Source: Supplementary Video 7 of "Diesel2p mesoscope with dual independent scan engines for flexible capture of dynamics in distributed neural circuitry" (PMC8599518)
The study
The authors built a two-photon microscope with a large field of view and two scan pathways that can be set independently, and tried it out by imaging neurons in the brains of living mice through a cranial window.

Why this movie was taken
It is one of several test experiments on scanning modes. In an awake transgenic mouse expressing the calcium indicator GCaMP6s (brighter when calcium rises) in excitatory neurons, one pathway raster-scanned a 2.25 mm² area while the other visited 12 chosen cell bodies one after another. The frames carry the label "Random access scan". Each small grey square is one cell-body region, 21.5 x 21.5 µm (16 x 16 pixels), placed on a black background that was not scanned. Depth 359 µm. The whole set is acquired 41 times per second; the label says it is displayed at 5x real time. How many scans each movie frame represents is not stated. Scale bar 50 µm.

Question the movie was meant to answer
What can be seen of each cell body, and of its GCaMP6s signal over time, when only small selected regions are scanned?

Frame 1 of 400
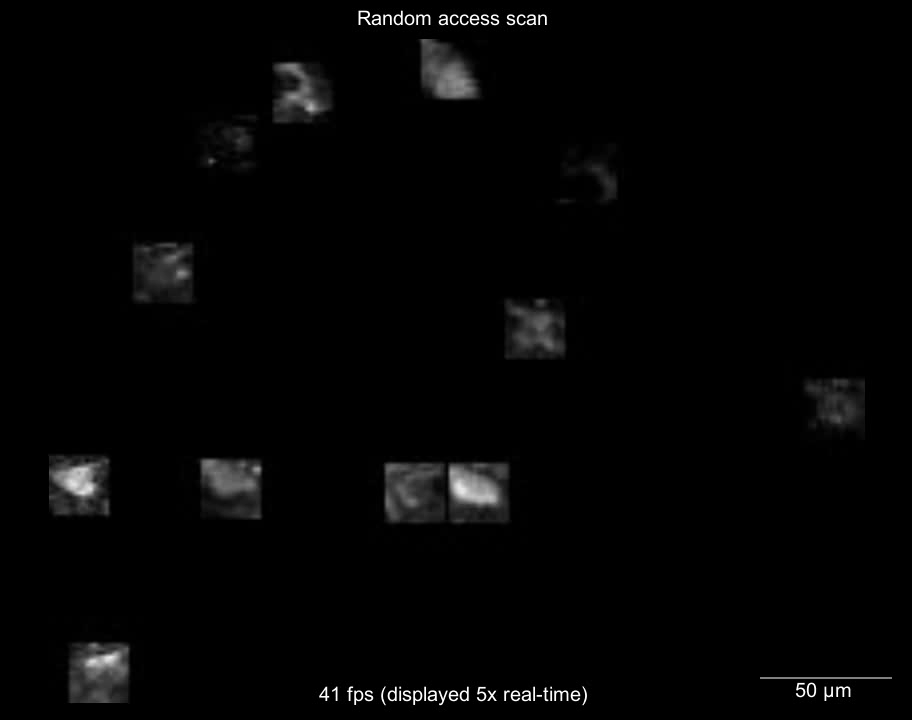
These are excitatory neurons, probably cortical and near the layer 2/3-4 border at this depth, in an awake mouse. When such a neuron fires, voltage-gated channels let calcium into the soma. Calcium binds the calmodulin part of GCaMP6s, and the indicator brightens. In other work, GCaMP6s rises over roughly a hundred milliseconds or more and fades over about a second as calcium is pumped out and the indicator releases it. Sampling at 41 Hz should therefore follow each transient closely, though not resolve every spike in a burst. The test is whether 12 small patches preserve each soma's identity and its calcium time course.

At this moment the neurons differ widely in GCaMP6s signal. The right-hand soma of the adjacent pair is bright and filled, while its neighbour shows only a dim, curved band, as expected when the indicator occupies cytoplasm around a nucleus that excludes it. The far-left soma is also bright, and two upper cells are barely visible. The bright somata may be active, but higher expression, indicator inside the nucleus or a focal plane missing the nucleus would look the same; only change over time can separate these. Small bright spots beside some somata are probably neurites crossing the patch.

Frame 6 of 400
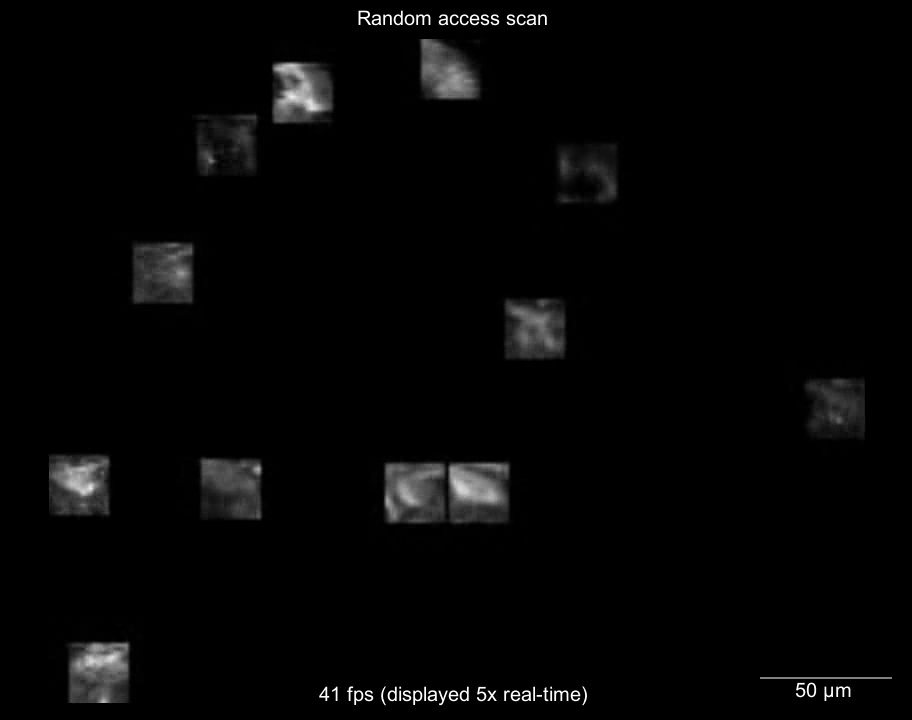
Several neurons change their GCaMP6s signal independently, which suggests separate firing histories, though slight tissue movement could contribute. The upper-left soma with the dark, nucleus-like hollow brightens almost at once, peaks around the middle of the interval and stays above its starting level. That fast rise and slower fall fits a short burst of spikes, with calcium entering faster than it is cleared. The left cell of the adjacent pair brightens more gradually, so its cytoplasmic band now stands out around a darker centre, and the lowest cell also brightens.

Meanwhile the soma between the pair and the far-left cell fades, and the far-left cell becomes dimmer and less sharp. Opposite changes argue against a single shift in laser power or gain. However, the blurring and the brighter surroundings in several patches could also come from brain motion in depth or neuropil activity. The bright right-hand cell of the pair stays bright, so high baseline expression remains possible.

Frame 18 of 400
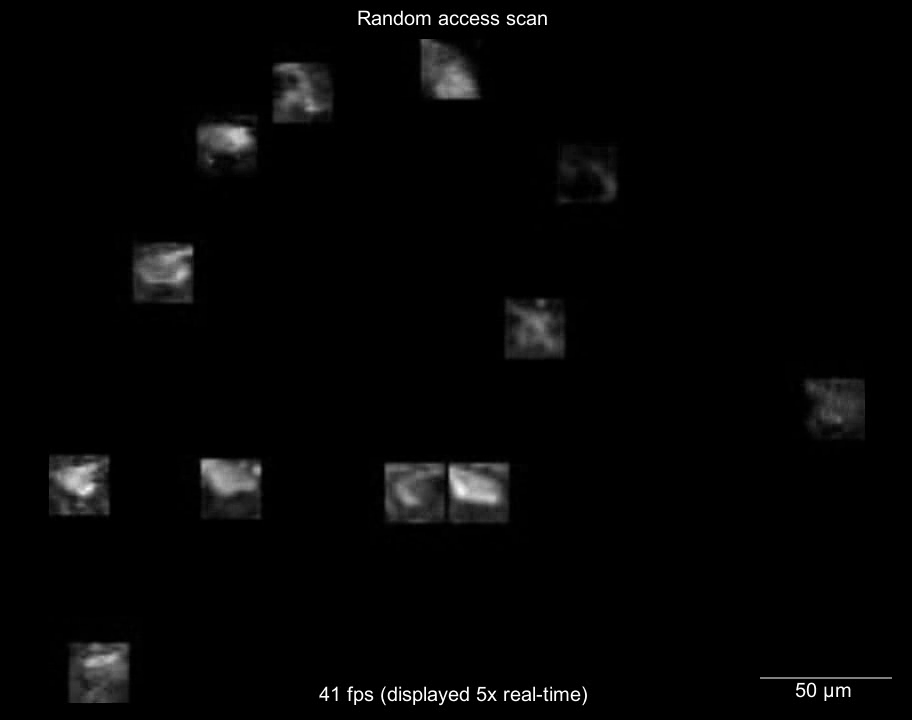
Three quiet neurons now brighten one after another, most simply because each fires its own burst and calcium floods its soma. The cell between the pair and the far-left neuron rises first. The nearly invisible upper-left cell follows, barely lifting off baseline before jumping to its peak and starting to dim. The cell below it brightens only at the end, as a bright rim of cytoplasm around a dimmer, probably nuclear, centre. In the jumping cell, a small spot beside the soma holds its place without brightening alike. This argues against tissue motion and suggests the spot is a neurite of another cell.

Meanwhile the hollow upper-left soma fades gradually while keeping its shape, supporting the earlier reading of a transient being cleared. The lowest cell and the left member of the pair also decline. The far-left soma dims, then sharpens and recovers, so motion may still contribute there. The staggered onsets could reflect shared network drive, but one sequence cannot show that.

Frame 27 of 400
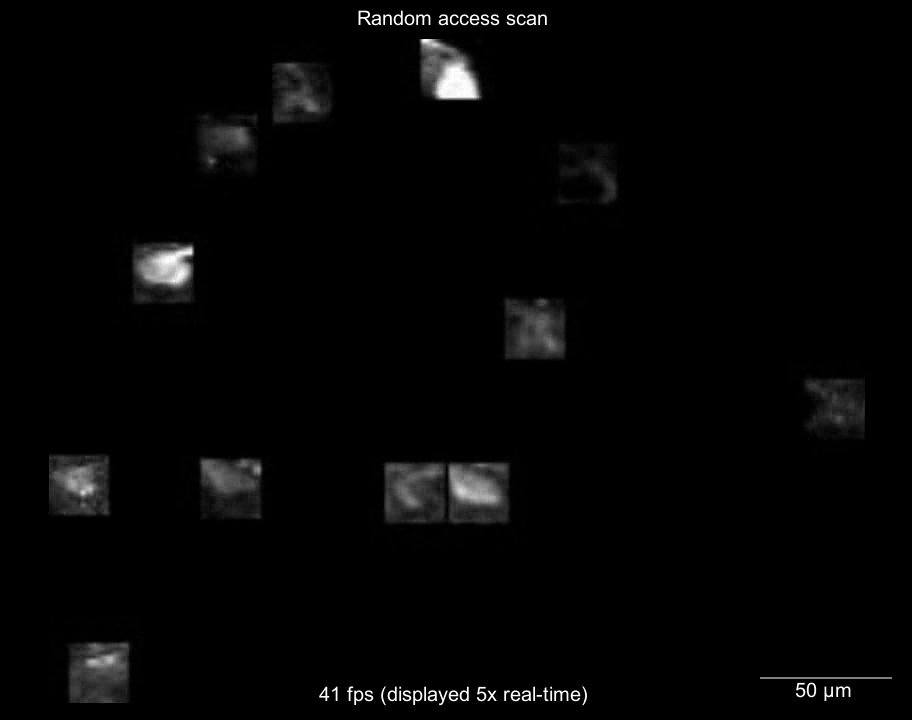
Two neurons fire strong bursts, one after the other, while most of the others clear calcium. The rimmed soma on the left was only at the foot of its rise: it leaps to near-saturation within about one frame, then declines slowly and is still bright at the end. Such a large, abrupt rise probably means many closely spaced spikes, with pumps and slow GCaMP6s unbinding setting the decay. The short process at its upper side brightens with it, so it is probably this cell's own dendrite, unlike the steady spot beside the jumping cell. The topmost soma holds steady until late, then jumps and is still at its peak; its sharp edge against the dimmer part of its patch argues for a somatic rather than a neuropil signal. Display saturation hides both peak sizes.

The jumping cell falls back toward baseline, and the hollow, far-left and lowest cells dim. The right cell of the pair also dims, suggesting that part of its brightness was calcium, although a shared neuropil decline could contribute.

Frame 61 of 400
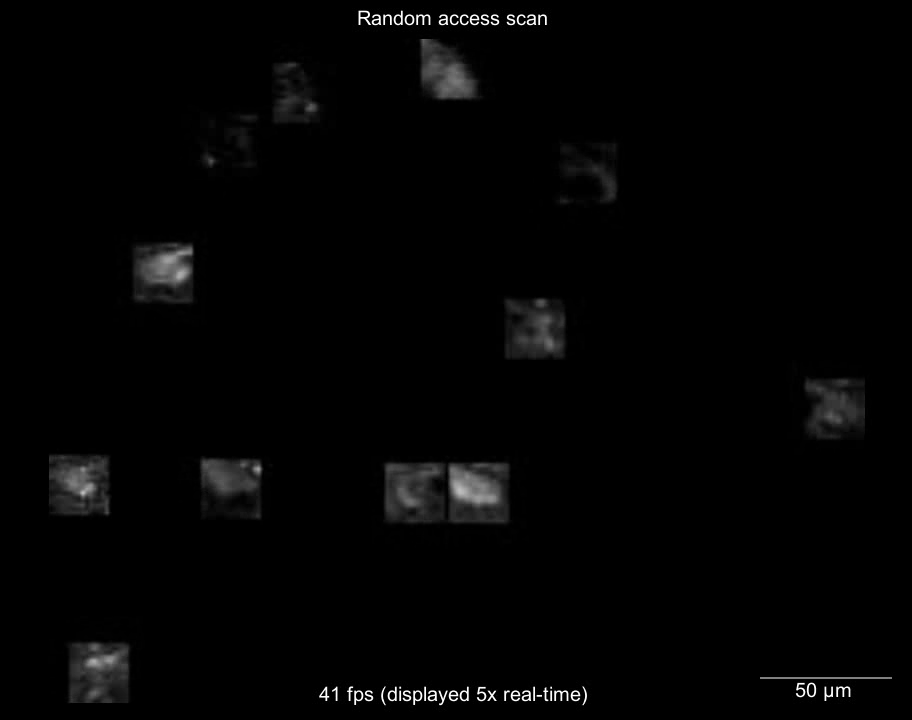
Calcium clearance dominates, but some neurons fire again before it finishes. The topmost soma loses most of its near-saturated signal, as expected of a burst followed by calcium removal and slow GCaMP6s unbinding. The rimmed soma dims, leaps again at frames 41-42 with a smaller rise in its process, then fades. A second burst probably added calcium before the first load was cleared, which strengthens the case that the process is its own dendrite. The far-left soma also brightens early and falls back while holding its outline, and the far-right neuron gives a small rise at about the same time.

At frames 48-49 several signals rise together. A slanting process in the hollow cell's patch and a branched one at the far-right cell's edge light up within about two frames, the tissue beside the topmost soma brightens, and the topmost and far-left somata gain a little. The two processes then fade over roughly ten frames without the patches jumping sideways, so calcium entering neurites in a shared event fits better than movement. The jumping cell sinks while its neighbouring spot persists. In the last frames every patch, background included, dims together, typically by about a quarter, so the final faintness is not all clearance.

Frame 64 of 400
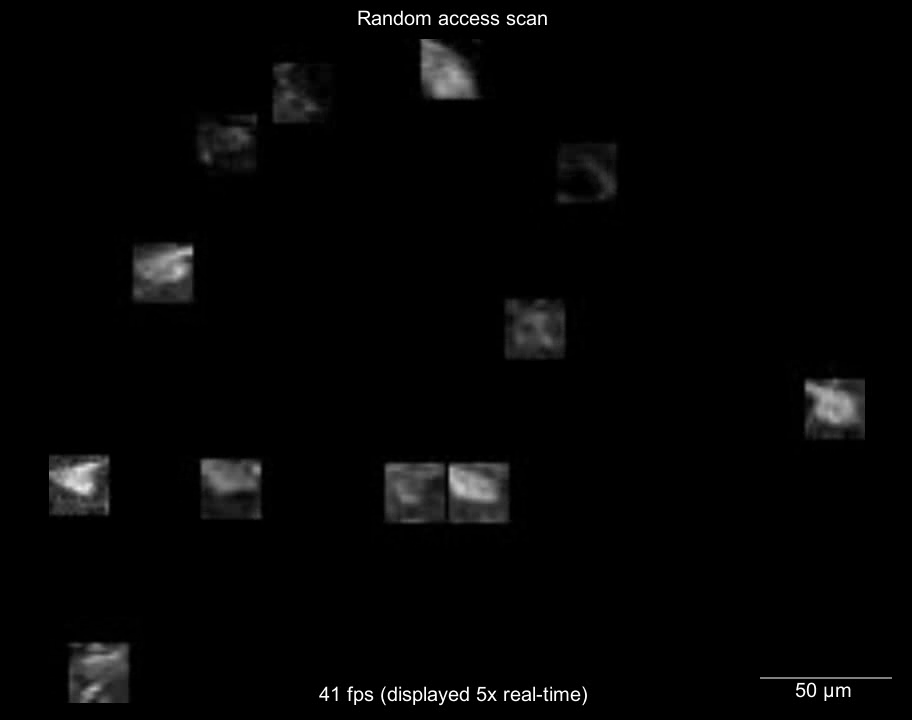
The far-right neuron probably fires a burst. Its soma climbs from a dim level and then gains about 70% between frames 63 and 64, lighting a ring of cytoplasm around a slightly darker, probably nuclear, centre. The process at its upper-left brightens with it and is probably its own dendrite. Its gain far exceeds that of most other cells, so calcium entry fits better than movement alone.

Part of the brightening is shared, because every patch is recovering from the brief common dimming at frame 61. The smaller gains in the topmost and jumping cells therefore cannot be assigned to firing. The far-left soma nearly doubles and fills out into a wedge with a tapering extension, probably because rising calcium reveals more of the cell. A slanting process in the lowest patch also gains about 80% while the structure above it changes little, which suggests calcium in that process rather than refocusing. At frame 64 the patches also shift sideways together by about half a micron, so movement may add to these changes. In awake mice, running can displace the brain by several microns in depth (PMC7318612) while arousal raises firing, so both could share one cause here.

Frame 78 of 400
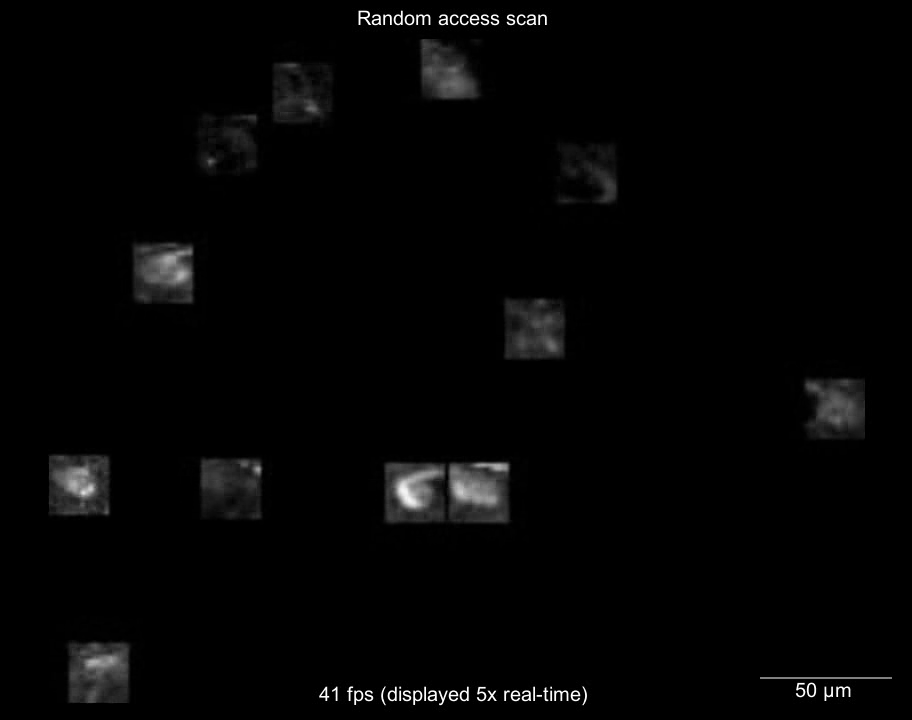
The left neuron of the adjacent pair probably fires a strong burst. Its curved cytoplasmic band first becomes clearer with only a modest gain, then leaps in brightness between frames 71 and 73 with the same outline and starts to fade, as expected of rapid calcium entry and slower clearance. A streak along the upper edge of its neighbour's patch doubles in step, while the neighbour's soma dims. The streak lines up roughly with the upper arm of the band, so it may be the firing cell's dendrite crossing there, and patch-wide averaging would mix the two cells.

The tissue moves during the first half: all patches slide together by up to about 1.4 µm around frames 68-69 and return by frame 72. The spots beside the hollow and jumping cells fade and reappear with this movement, which may include some change of depth. The far-right cell's abrupt rise and gradual decline fit a burst, and the far-left cell loses its wedge as it dims over the same period, probably by clearing calcium. The middle-left soma nearly vanishes while its spot persists, further evidence that the spot belongs to another cell.

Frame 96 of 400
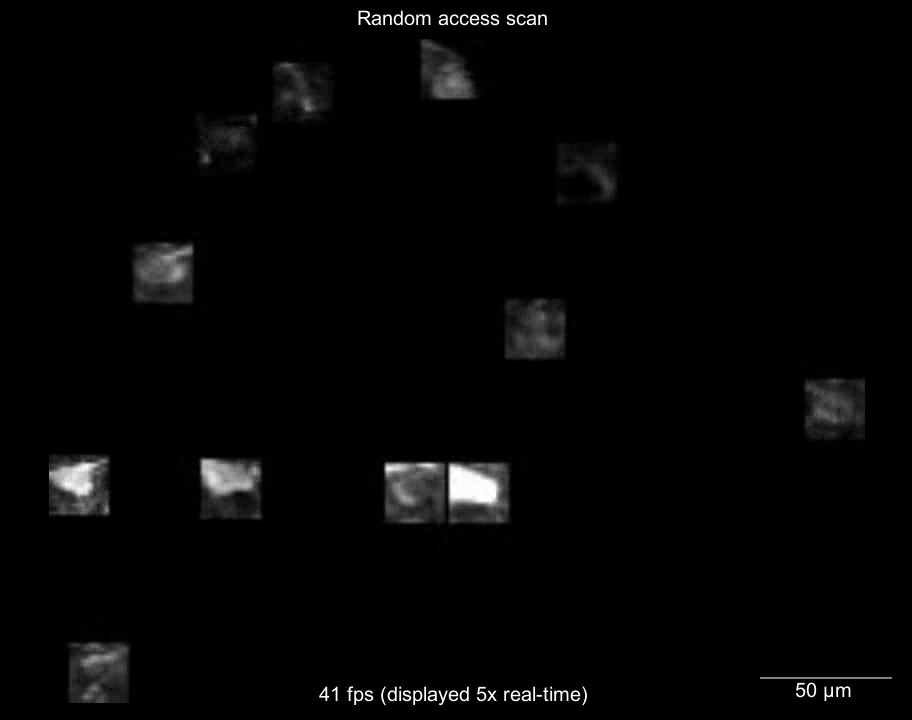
Both neurons of the adjacent pair now fire strong bursts at almost the same moment, around frame 84. After dimming briefly, the right soma fills within about two frames and stays near saturation, so its earlier brightness was not a fixed ceiling and it is probably firing in a sustained way. No dark centre shows even during the rise, so the focal plane probably misses the nucleus, or the indicator fills it. The left cell rebrightens to its previous peak and then fades to a faint band, as expected of a second burst being cleared.

Two different streaks cross these patches. The one on the right patch's upper edge again follows the left cell. A second, along the left patch's upper edge, brightens with the right soma and stays bright as the left band fades, so it is probably a process of the right cell.

The topmost soma gives a small transient near frame 88. The middle-left soma brightens gradually, then jumps in the last frame together with the far-left soma, probably from near-coincident bursts. The patches are displaced together by up to about a micron during much of frames 85-96, but only these two somata jump, so movement alone cannot explain their gain.

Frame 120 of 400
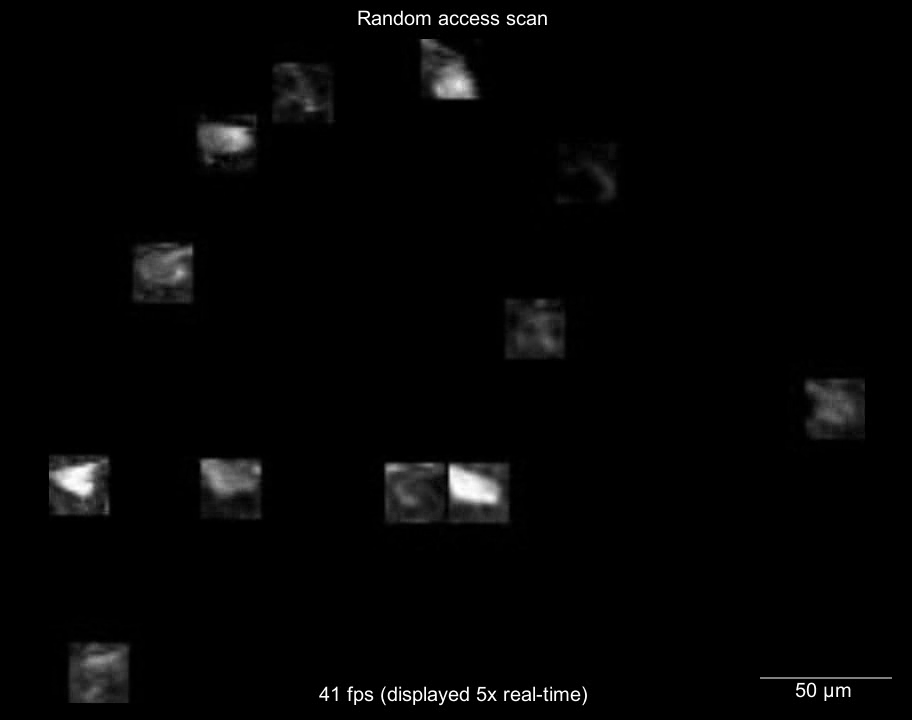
The jumping cell fires twice, and the topmost and middle-left neurons fire fresh bursts late in the interval. At frame 97 the jumping soma triples within one frame, just as the middle-left and far-left somata reach their peaks and a branched process at the far-right cell's edge more than doubles while that cell's soma gains little. These near-coincident rises suggest shared drive. The middle-left soma then falls steeply and the jumping cell fades. The topmost soma dims before doubling at frame 113, the jumping cell bursts again at frames 118-119, and the middle-left soma partly rebrightens with the far-left soma, while the middle-left spot persists through the trough. The hollow and upper-right cells do not rise with them, so calcium entry from separate bursts explains the gains better than brain motion or a shared neuropil signal.

The right cell of the pair stays near saturation long after the middle-left signal has collapsed, probably because it kept firing or carried a larger calcium load; it starts to dim only late, and display saturation may mask the start of its decay. The streak above its left neighbour weakens as it dims, again fitting the right cell's own dendrite.

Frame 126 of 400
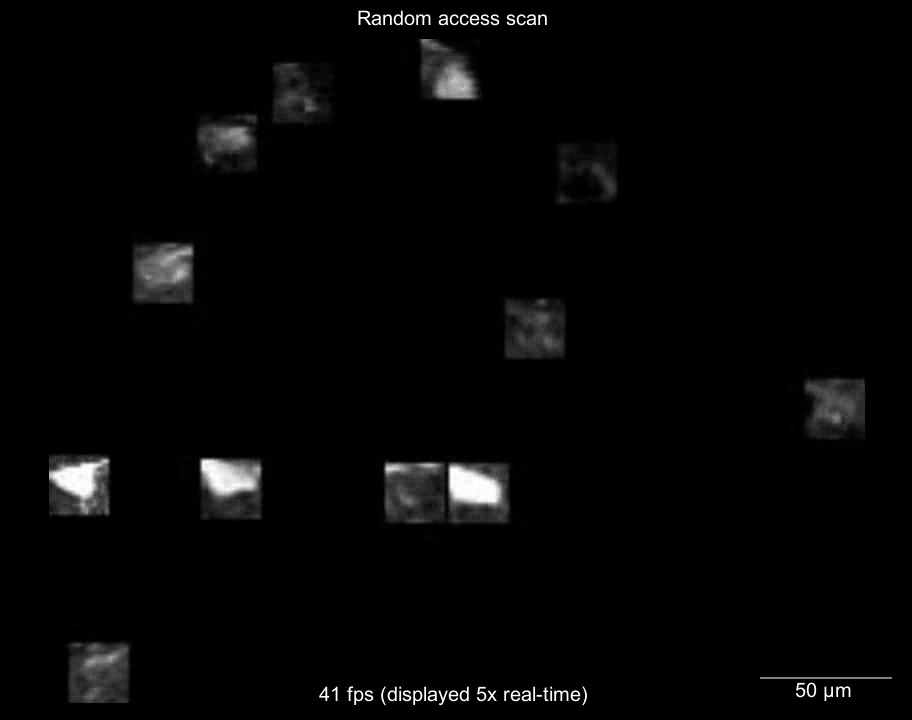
The right neuron of the adjacent pair interrupts its calcium clearance, probably by firing again: after a slight further dip, its soma refills to near saturation by mid-interval and stays there. The streak above its left neighbour gains about 70% with it while that neighbour's own band stays faint, strengthening the case that the streak is the right cell's dendrite.

The middle-left soma first dims, edges up, then leaps to near saturation within about one frame, so its earlier partial rebrightening was probably a smaller burst. Its outline holds and the spot beside it gains far less, which fits calcium entry rather than a focal shift. The far-left soma also brightens at the end and its outline spreads, as it did with this cell before, without the patches moving appreciably. Shared input could explain the pairing. The rimmed soma and its process rise modestly by frame 124, though background in many patches rises then too.

The jumping cell fades steadily as expected of calcium clearance after its burst, while the topmost soma barely changes.

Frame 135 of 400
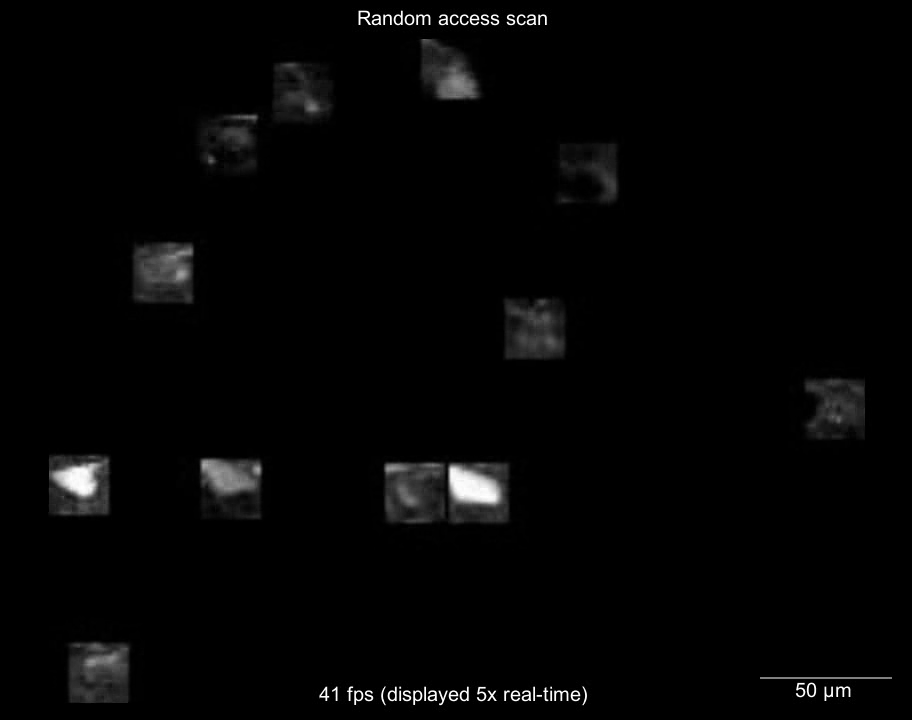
Calcium clearance now dominates, but neurons that peaked close together are recovering at different rates. The middle-left soma drops steadily from near saturation to a mid-level glow with no rebound, as expected of a single burst ending while pumps remove calcium and GCaMP6s slowly releases it. The spot at its upper edge stands out again as the soma dims, so it still looks like a separate neurite.

The far-left soma brightened alongside it but stays near saturation, probably because it fired longer or took in more calcium. Shared input may have triggered both, but their calcium histories then diverged. Its tapering extension and surroundings dim while its core stays bright, so clearance has probably begun behind display saturation.

The right cell of the pair looks almost unchanged in its saturated core, but its bright area shrinks and the unsaturated streak above its neighbour loses about a third. If that streak is its dendrite, this cell is also already clearing calcium. The jumping cell sinks nearly to baseline, the topmost soma falls by a third and the rimmed soma by about a quarter.

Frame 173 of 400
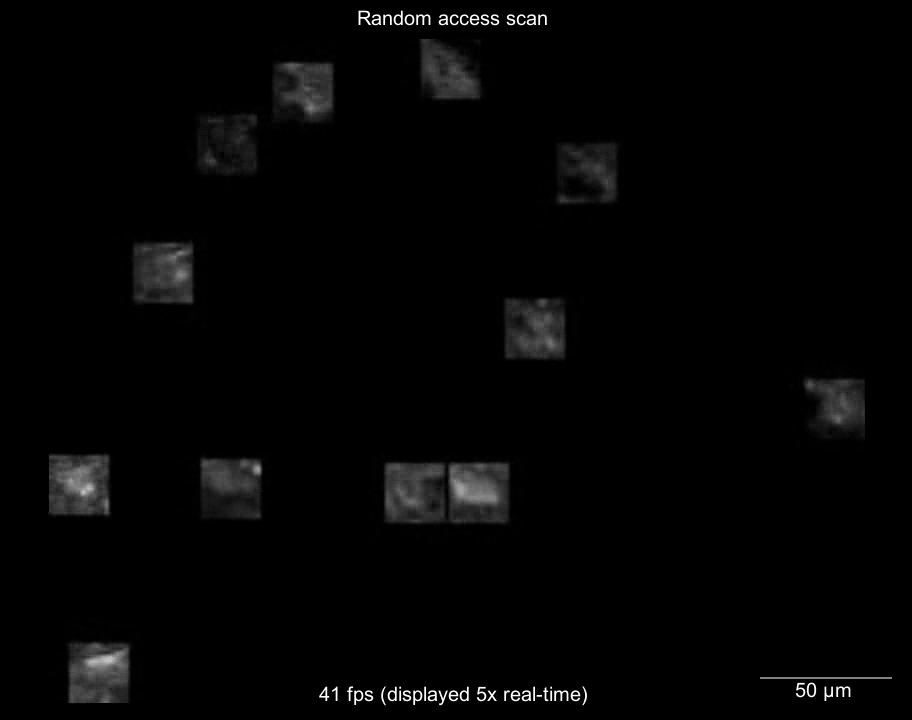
The right cell of the pair and the far-left neuron clear much of their calcium, probably because sustained firing has ended. Both leave saturation before mid-interval, rebound partly around frames 146-147, then decline; the right cell rebounds once more near frame 157, so a few further spikes probably interrupt its clearance. The streak above the pair's left cell fades with the right cell, further supporting its identity as that cell's dendrite.

Early on, three other neurons probably fire bursts close together. The left cell's cytoplasmic band brightens near frame 141 and again near 147. The middle-left soma rebrightens, interrupting its recovery, and the far-right soma doubles within a frame at 146 with the process at its upper-left. All three fade over a longer period than they rose, and the middle-left spot outlasts its soma once more. The timing suggests shared input.

From about frame 168 the hollow cell's patch, the upper-right cell and the lowest cell's upper streak brighten along with the dark tissue around several somata, with little sideways movement. A shared neuropil signal is a likely cause, since neuropil activity can be coherent across 200 µm of cortex (PMC5519560), though a slight change of depth is possible. The far-left soma fades to a speckled glow.

